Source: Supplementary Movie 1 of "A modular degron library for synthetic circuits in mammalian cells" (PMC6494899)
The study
The authors assemble degrons, protein tags that set how fast a protein is degraded, and test how they affect synthetic gene circuits in cultured mammalian cells.

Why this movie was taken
It follows one version of a circuit in transfected human HEK-293 cells after doxycycline is added. Two plasmids carry the doxycycline sensor rtTA, the transactivator TtgR-VP16, the translational repressor L7Ae with the degron 3xUbVR, and a fluorescent timer reporter, Fast-FT, also tagged with 3xUbVR. Fast-FT mRNA carries the L7Ae binding site (C/D box). Fast-FT is imaged in its blue and red forms; Citrine, made with L7Ae through a self-cleaving peptide, reports L7Ae induction. Panels: bright-field (top left), Fast-FT blue (top right), Fast-FT red (bottom left), Fast-FT blue plus Citrine (bottom right; Citrine appears green). Images every 20 min for about 40 h; the clock runs from 0:00:00 to 39:40:04 (h:min:s). Scale bar 100 µm.

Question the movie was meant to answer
How do the Fast-FT and Citrine signals in the cells behave over time after doxycycline is added?

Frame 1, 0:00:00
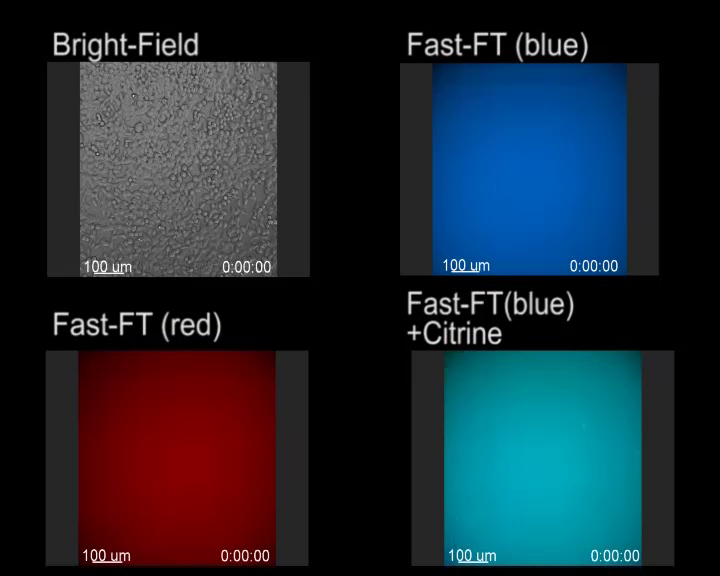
These HEK-293 cells carry a transfected circuit that should make a reporter and then its repressor. Doxycycline binds rtTA, letting it activate transcription; TtgR-VP16 probably relays that signal to L7Ae, so repression would lag behind Fast-FT synthesis. L7Ae binds the C/D box in Fast-FT mRNA and blocks its translation, while Citrine, released from the same polypeptide as L7Ae, reports that the repressor has been made. Fast-FT matures through a blue form into a red one over hours, so blue marks recent synthesis and red marks protein that has survived. The 3xUbVR degron should send Fast-FT and L7Ae to the proteasome quickly. Fast-FT should then track its own synthesis, with little lasting long enough to turn red. Citrine has no stated degron and may outlast L7Ae. The experiment asks whether these opposing steps produce a pulse of Fast-FT.

At time zero the circuit is off, or below detection. The cells form a dense, attached monolayer with small gaps and scattered rounded cells, which may be dividing, loosely attached or stressed. No cell clearly stands out for Fast-FT in either form, and Citrine shows at most one faint speck. The smooth glow is background under uneven illumination, so weak leaky expression could be hidden.

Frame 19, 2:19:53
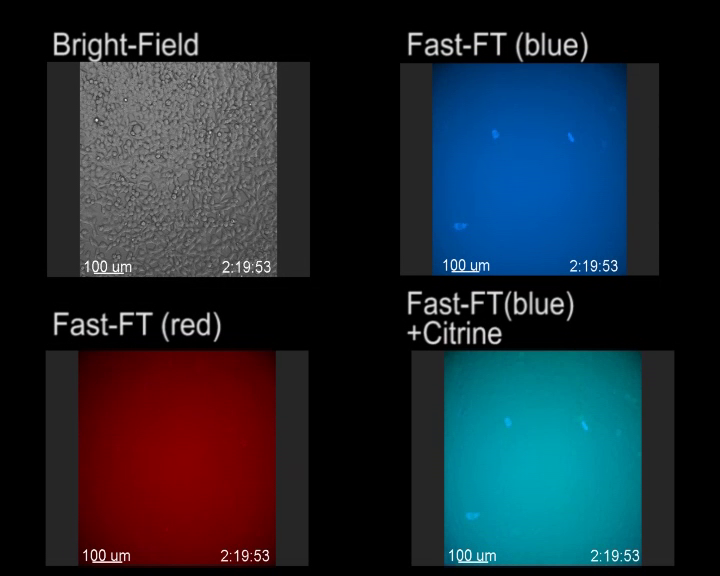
Doxycycline has switched on the first arm of the circuit: a few cells are making Fast-FT faster than the 3xUbVR degron removes it. Three stand out, called here, by position, the first and second responders in the upper half of the field and the lower responder. The second responder leads slightly, rising faintly above background by about 40 min, and the other two are clear by about 1 h. All three are still brightening at 2:19, so L7Ae repression does not yet dominate. Such an early start fits known Fast-FT kinetics, in which the blue form peaks within tens of minutes and the red takes about 4 to 7 h to reach half (PMC8952768, PMC11807314). The absence of red fluorescence is therefore expected at this age and does not yet test the degron.

Only these three respond clearly among hundreds of cells, probably because transfection gave them more plasmid. Citrine shows only very faint patches, consistent with L7Ae lagging by an extra transcription step. The speck seen at time zero lies where the second responder lit up, so weak leaky Citrine was probably already present there. Fewer cells look rounded now, perhaps because they have spread, though a focus shift could contribute.

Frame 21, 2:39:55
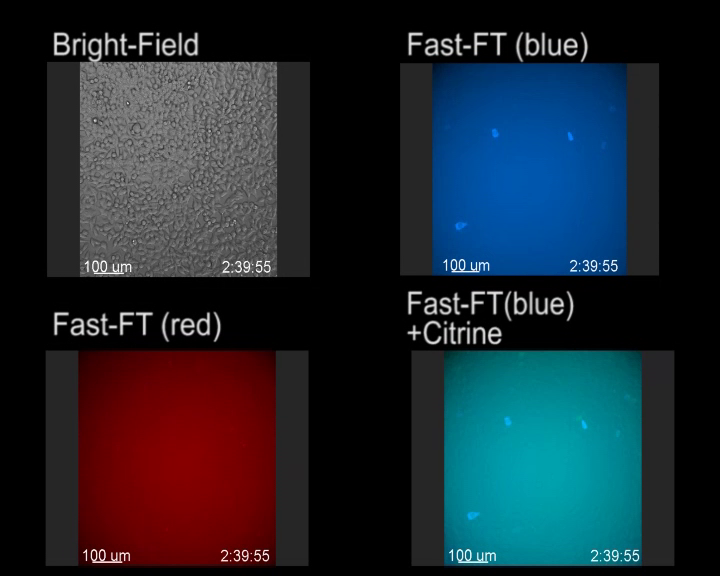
Fast-FT synthesis still outpaces its removal, and more cells are crossing the detection threshold. The three early responders stay lit and look slightly brighter. A fourth cell near the second responder, at the edge of the field and barely above background at 2:19, is now distinct, and a similarly faint one has appeared above it toward the upper edge, with another at the opposite edge. The earlier count of three responders therefore reflected sensitivity as much as biology. The latecomers probably carry fewer plasmid copies and take longer to build up visible protein, though a later start of transcription would look the same.

Fast-FT in the lower responder surrounds a dimmer centre, perhaps its nucleus, but the image is too coarse to be sure. Citrine remains limited to faint patches, one in a cell touching the second responder that shows no Fast-FT, so L7Ae is probably still too scarce to curb translation in the bright cells. No clear red Fast-FT has appeared, as expected this early.

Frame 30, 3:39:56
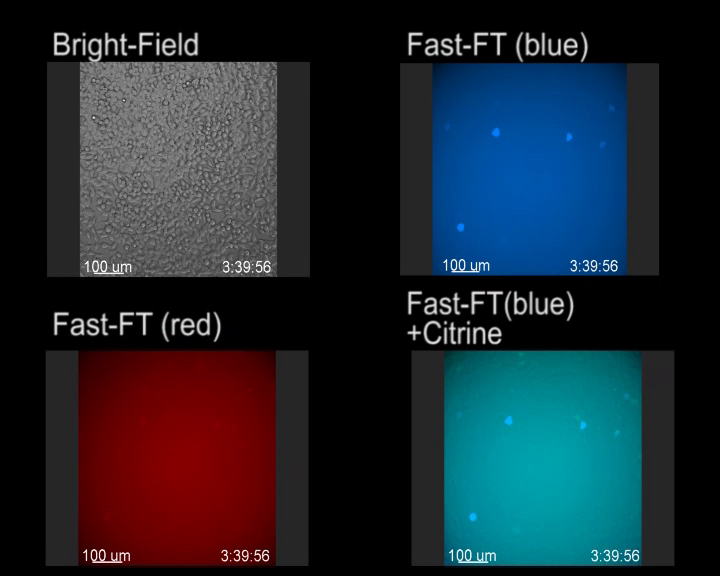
Fast-FT is still being made faster than it is degraded, and some of it has now probably lived long enough to mature. Faint red fluorescence, barely above background, appears where the three early responders lie, roughly two to three hours after their blue signal began. The 3xUbVR degron therefore seems not to clear every molecule before it matures, perhaps because high expression strains degradation. The first responder has brightened, the two weaker cells near the second responder are clearer, and another faint cell shows near the opposite edge.

The lower responder changes from a spread cell with a dim centre to a compact, evenly bright sphere by 3:19 and stays round. Mitotic entry could explain this, as nuclear envelope breakdown would let Fast-FT mix throughout, but stress or detachment could also round it. Rounding thickens the cell, so its brightness is not a clean measure of synthesis.

Citrine patches are slightly clearer, some beside rather than within bright Fast-FT cells, but L7Ae repression is not yet evident.

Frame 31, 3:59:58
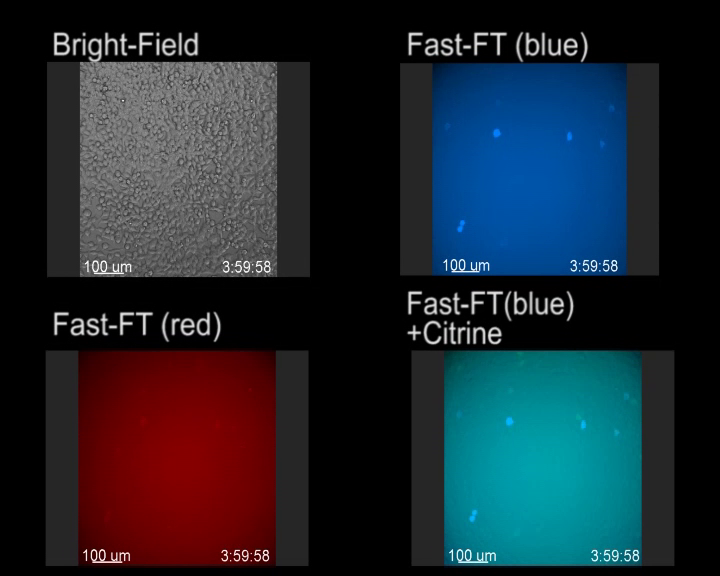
The lower responder has divided, settling the earlier question about its rounding: mitosis now fits far better than stress or detachment. The sphere present from 3:19 to 3:39 has become two smaller, touching bodies of similar brightness by 3:59. Cytokinesis therefore fell within this 20-minute interval, and the 20 to 40 minutes spent round fit a normal mitosis. Fragmentation of a dying cell is less likely, as it usually gives uneven pieces.

Both daughters carry Fast-FT because division shares out the existing protein, halving the amount per cell while barely changing its concentration. Their smaller size thus says nothing about repression. They probably also shared the plasmids, perhaps unequally, so their later expression could diverge.

The first responder has become more compact and rounder, but one frame cannot show whether it too is entering mitosis. Elsewhere, Fast-FT stays bright, its red form barely detectable and Citrine patchy and faint, so L7Ae repression is still not visible.

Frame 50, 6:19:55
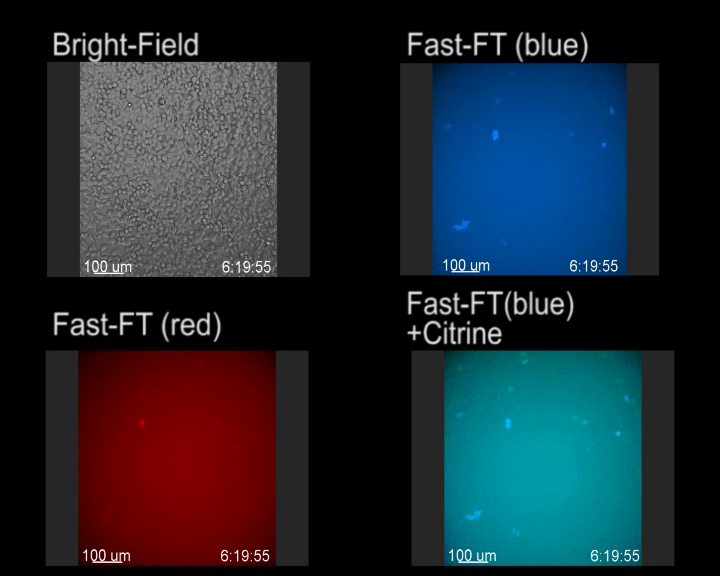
Repression now probably dominates in the second responder. Its blue Fast-FT begins to fade by about 4:39 and is nearly lost in the background by 6:19, halving about every hour, while weak Citrine becomes distinct at the same place, beside the neighbour that holds Citrine alone. That pairing fits L7Ae blocking new translation while 3xUbVR-driven degradation and maturation remove the remaining blue form. Persisting Citrine argues against simple loss of the cell, although reduced transcription could also contribute. Its red signal stays faint and is already declining, so little of the lost blue protein seems to have accumulated as mature Fast-FT.

The circuits are not synchronized: two cells near the second responder brighten as it fades, probably because plasmid dose or ratio differs. One of them, the edge cell, gains Citrine and Fast-FT together, so L7Ae expression does not at once stop the reporter; its repressor may still be too scarce for its reporter mRNA.

The first responder stays bright and now shows clear red fluorescence, so some Fast-FT outlives maturation there. It is round until 5:20, lengthens by 5:39, and shows two touching lobes in both forms at about 6:00, so it has probably divided. The lower daughters have spread and extended processes, supporting the earlier reading of mitosis; thinning may explain their dimmer Fast-FT.

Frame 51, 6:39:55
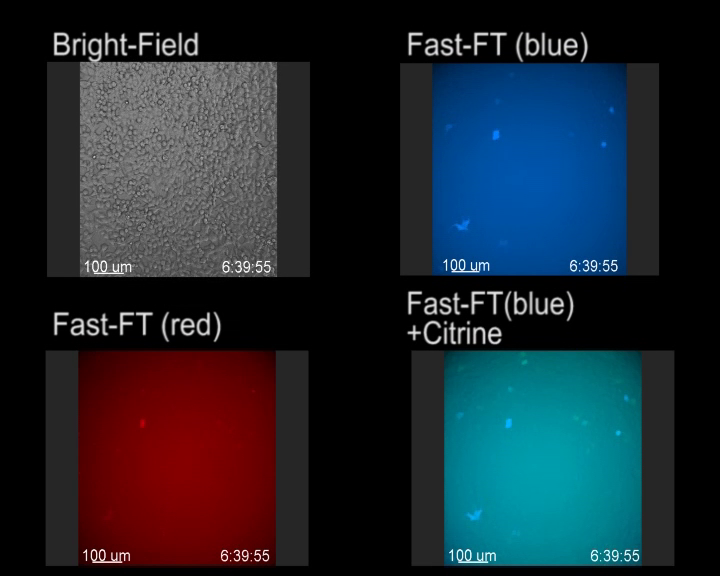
The circuit's state barely changes over these 20 minutes: cells remain split between those where Fast-FT synthesis keeps up with degradation and those where repression probably prevails. The second responder's blue Fast-FT is now almost indistinguishable from background while its Citrine persists, so its decline has not reversed. This fits continued translational block by L7Ae. Persisting Citrine alone does not prove that L7Ae is still being made, because Citrine may outlive the degron-tagged repressor.

The first responder keeps strong blue and clear red fluorescence, so new protein is still being supplied alongside the older, matured pool. Its two lobes draw into a shorter, broader form, as two daughters settling against each other would, which fits the division proposed at about 6:00. The lower daughters have changed the shape of their processes while staying fluorescent, as living, motile cells do.

Several Citrine-positive cells near the upper edge show little blue Fast-FT, perhaps because an unequal plasmid ratio gives them excess L7Ae.

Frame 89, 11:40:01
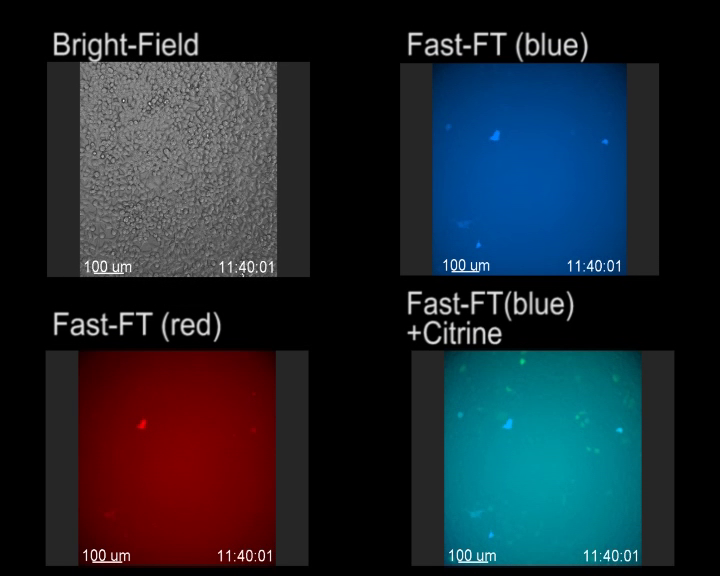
The delayed repressor arm is now prominent, as L7Ae-linked Citrine brightens in scattered cells of the upper half while blue Fast-FT fades in several early expressers. One of the two cells that brightened beside the second responder loses its blue signal after about 8:20 and is nearly dark by 10:00. Weak Citrine was already visible at its position and in a touching neighbour before the fall and does not strengthen there, so the link to L7Ae is weaker than in the second responder. The edge cell does the opposite, keeping bright blue while its Citrine also rises. At the second responder's position two Citrine-positive cells become four between about 7:40 and 10:00, so both have probably divided and passed Citrine to their progeny.

The lower daughters dim mostly after 8:20 but keep faint red fluorescence, so new synthesis has probably fallen while older Fast-FT lingers. Weak Citrine emerges within their outline from about 9 to 10 h, favouring L7Ae repression, although reduced transcription or spreading could also contribute.

The first responder's probable pair has not ended its pulse. Its blue stays strong and its red increases, as expected if synthesis outruns repression and the degron leaves a maturing pool. A new blue cell appears near the lower edge by about 9 h, showing that activation remains unsynchronized.

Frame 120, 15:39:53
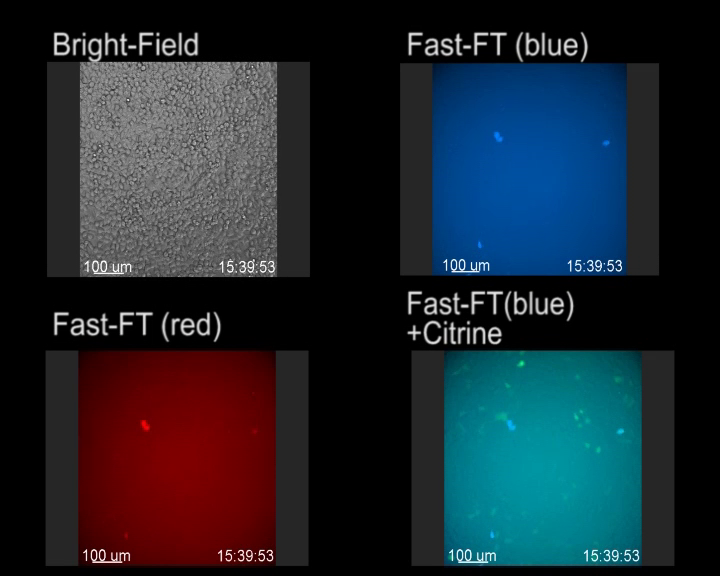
The Fast-FT pulse is ending in more of its early expressers. The lower daughters lose their blue signal by about 13:40, and their faint red follows about an hour later. Matured Fast-FT does not revert to blue, so its loss points to removal by 3xUbVR-driven degradation with little new supply, although dilution, spreading or bleaching of so weak a signal could contribute. The weak Citrine that emerged within them stays at the same place with a matching outline as the blue disappears, so it can be assigned to them fairly well and fits L7Ae repression. The weak blue cell at the edge on the first responder's side also fades.

Citrine, and so probably L7Ae production, spreads to more cells, including a diffuse patch beside the first responder. That responder stays blue and red, so synthesis still replaces what is lost. It again resolves into two touching lobes in both forms, supporting the view that it is a cell pair.

The late starter near the lower edge shows faint red from about 13:20, roughly five hours after its blue appeared, consistent with slow maturation of surviving protein.

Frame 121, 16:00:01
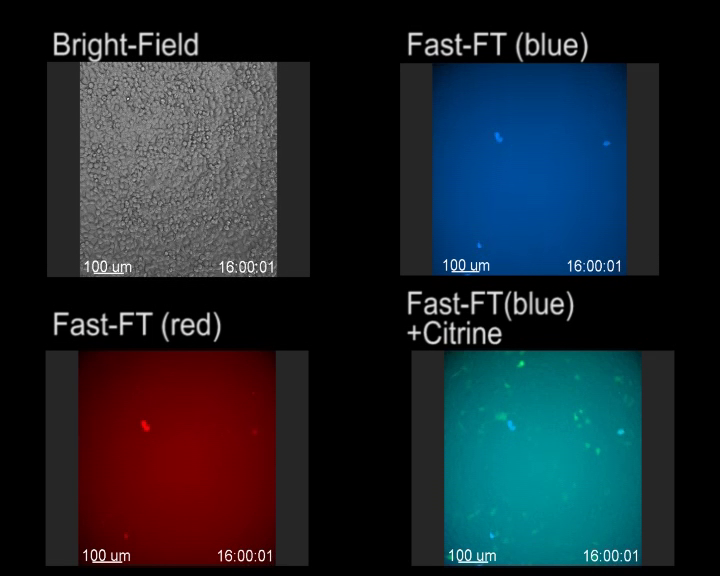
The circuit barely changes over these 20 minutes. Three Fast-FT sources stay lit: the first responder's probable cell pair, the late starter near the lower edge, and a cell at the edge on the second responder's side. Each also keeps a red signal, strong in the pair and faint in the other two. New Fast-FT is therefore probably still replacing what degradation and maturation remove, although this interval alone is too short to show whether that balance is holding.

The late starter's blue patch looks slightly smaller and dimmer. This could be the start of repression, but a change in cell shape or focus would look the same, and its red has not clearly changed.

The Citrine-positive cells hold their positions and brightness, and most still lack visible blue Fast-FT. The patch beside the first responder remains next to the bright pair rather than clearly within it, so it probably marks L7Ae expression in a neighbour and does not show repressor in the pair itself.

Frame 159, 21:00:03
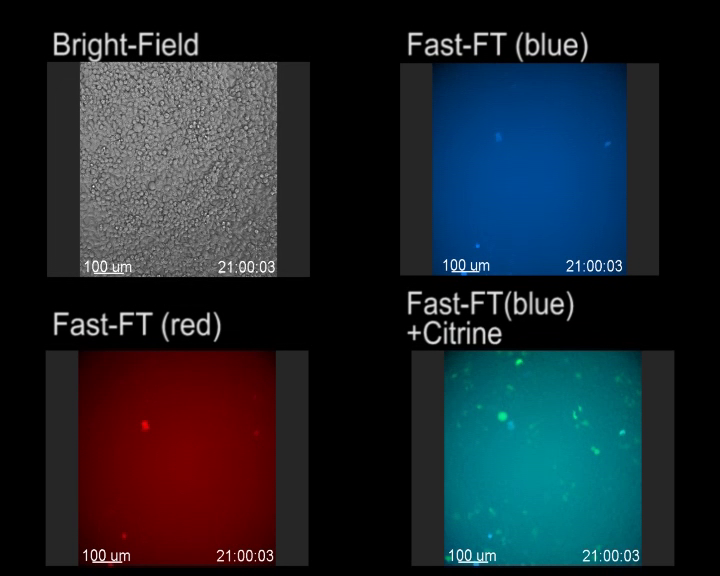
Fast-FT synthesis is now slowing in the first responder's probable pair. Its blue form dims steadily after about 16:40 to roughly half by 21:00, while its red stays bright in a more compact patch, too close to the display maximum for small changes to show. The remaining pool is therefore older: less new protein arrives to replace what matures. From about 19:20 a weak Citrine spot appears at the pair's own position, separate from the brighter neighbour, and strengthens by 21:00. L7Ae repression is thus plausible there, although the blue began to fall before Citrine could be detected, so falling transcription or plasmid dilution could contribute.

The edge cell on the second responder's side has carried Citrine alongside bright Fast-FT for many hours. Its Citrine now strengthens as its blue fades, consistent with L7Ae repression once the repressor outweighs the reporter mRNA.

Beside the pair, the Citrine-positive cell or cells brighten, then appear as one compact sphere at 21:00. Rounding, perhaps for mitosis, concentrates the signal, but the total also rises, so Citrine is probably still being made.

The late starter stays blue with clearer red. Another cell at the lower margin shows both forms, so it may have moved into view already expressing.

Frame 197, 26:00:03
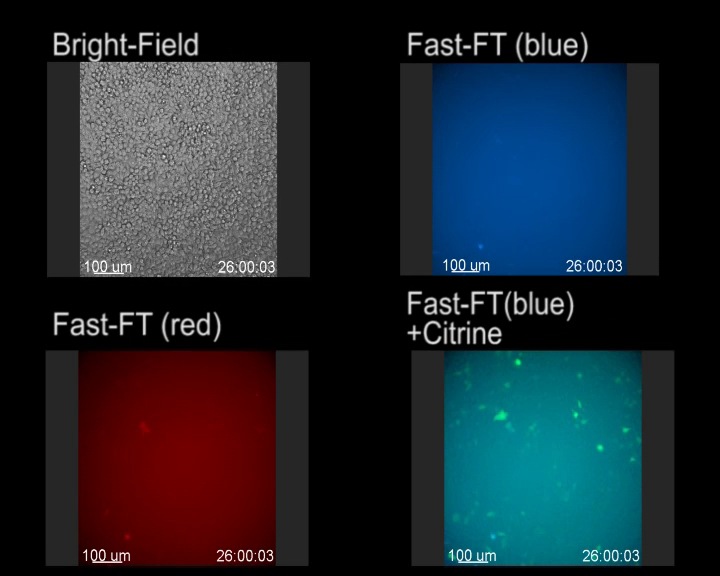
The longest Fast-FT pulse is now ending. The first responder's probable pair loses nearly all its blue form, and its red stays bright until about 22:40, then falls to a faint patch by 26:00, halving about every two hours. Red lagging blue is expected when a shrinking blue pool still feeds maturation. Once resupply drops, mature Fast-FT is therefore cleared within hours. 3xUbVR-driven degradation probably does much of this, though the patch also loosens, so spreading or division may contribute. Citrine at the pair's own position becomes distinct over the same hours, which supports L7Ae repression as part of the shutdown.

The edge cell loses both Fast-FT forms while Citrine persists there, strengthening the case for L7Ae repression. The late starter keeps weaker blue and a red signal that is now at least as clear, and its own Citrine can be made out by about 23:20, beside other Citrine-positive cells.

Beside the pair, the Citrine-positive sphere stays round to about 21:40 and then spreads, as after mitosis, but two daughters are not resolved. Citrine elsewhere largely persists, as expected if it outlasts degron-tagged proteins or is still being made.

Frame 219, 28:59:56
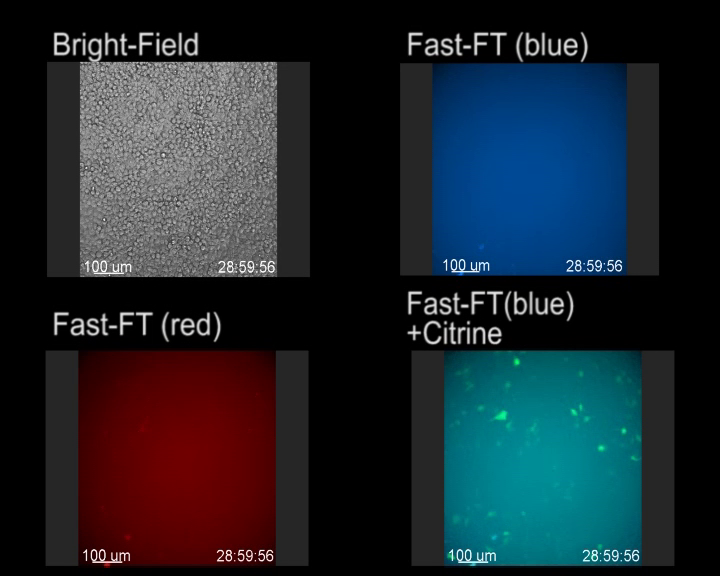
The last Fast-FT pulses are winding down while the repressor arm stays on. The first responder's probable pair has no clear blue form left, and its red patch fades to a barely visible trace, while Citrine stays at its position. With little new protein arriving to mature, degradation is probably clearing what remains, although spreading and dilution could contribute. The late starter's compact blue signal becomes fainter and more diffuse by 28:59, and its red weakens too. Distinct Citrine now sits at its position, so L7Ae repression could explain the decline, though flattening of the cell would also lower its brightness.

A cell at the lower margin shows both Fast-FT forms at 28:59. It may be the one seen there at 21:00 moving back into view, so it is not good evidence of a new activation.

Citrine remains bright in most of its cells, which change shape and rearrange near the second responder's former position. These living cells retain Citrine, but its persistence alone cannot show whether degron-tagged L7Ae is still being made.

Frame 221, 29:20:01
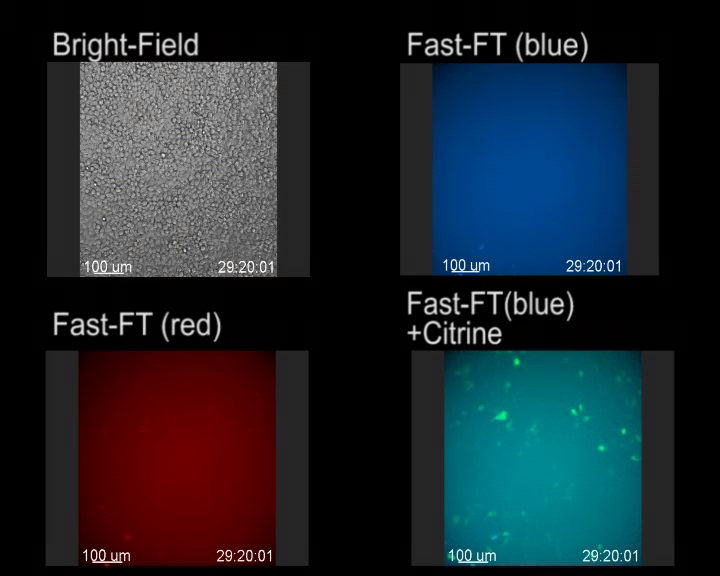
The circuit stays in its late state, with little Fast-FT left and the repressor's reporter still on. The first responder's probable pair has dimmed from a faint red patch to a trace at the limit of detection, as expected when degradation clears the last matured protein without resupply. The late starter keeps weak blue and clearer red Fast-FT, so its shutdown is still incomplete even though Citrine is present at its position.

The cell at the lower margin nearly loses both Fast-FT forms together within 20 minutes. Repression should dim the blue form first and the red later, as in the pair, so this cell has more likely moved out of view. That supports the earlier reading that cells drift across this edge.

Citrine is almost unchanged in brightness. The bright cell beside the pair's position slightly alters its outline and shortens a process, as an attached, living cell would, without any sign of a new change in L7Ae expression.

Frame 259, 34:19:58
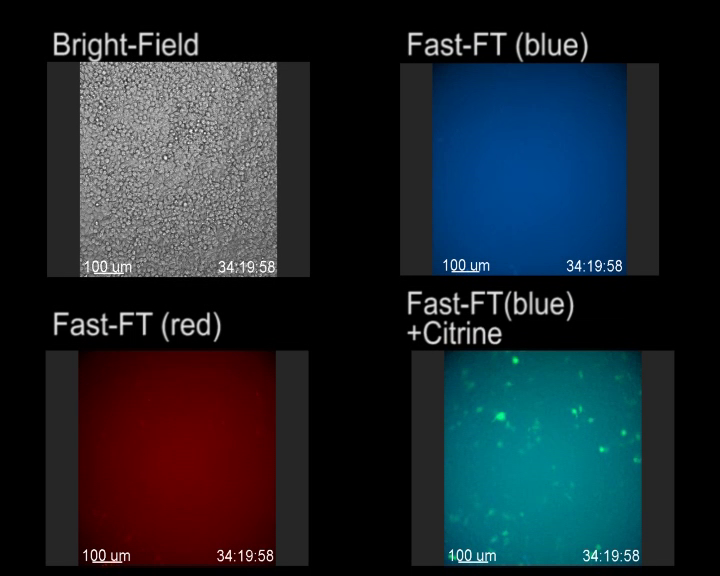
The late starter's Fast-FT pulse has now ended. Its blue form fades from about 29 h and is lost by about 32 h, while its red trails by roughly two hours and is near the limit of detection at 34:19. New synthesis has probably dropped too low to offset 3xUbVR-driven degradation, and the lag is what a maturing but no longer resupplied pool should give. Citrine stays distinct at its position throughout, which fits L7Ae repression, although plasmid dilution or falling transcription could contribute.

This pulse lasted roughly 23 hours, close to that of the first responder's pair despite starting about eight hours later. That hints at timing within each cell rather than a field-wide shutdown, though the second responder's pulse was far shorter. The pair's red is now gone or no more than a trace. The cell at the lower margin shows red again between about 30:00 and 33:20, then leaves view.

Citrine persists in most of its cells within a dense, intact monolayer, so widespread cell loss does not explain the missing Fast-FT. The bright cell beside the pair's position becomes more compact, without clear evidence of division.

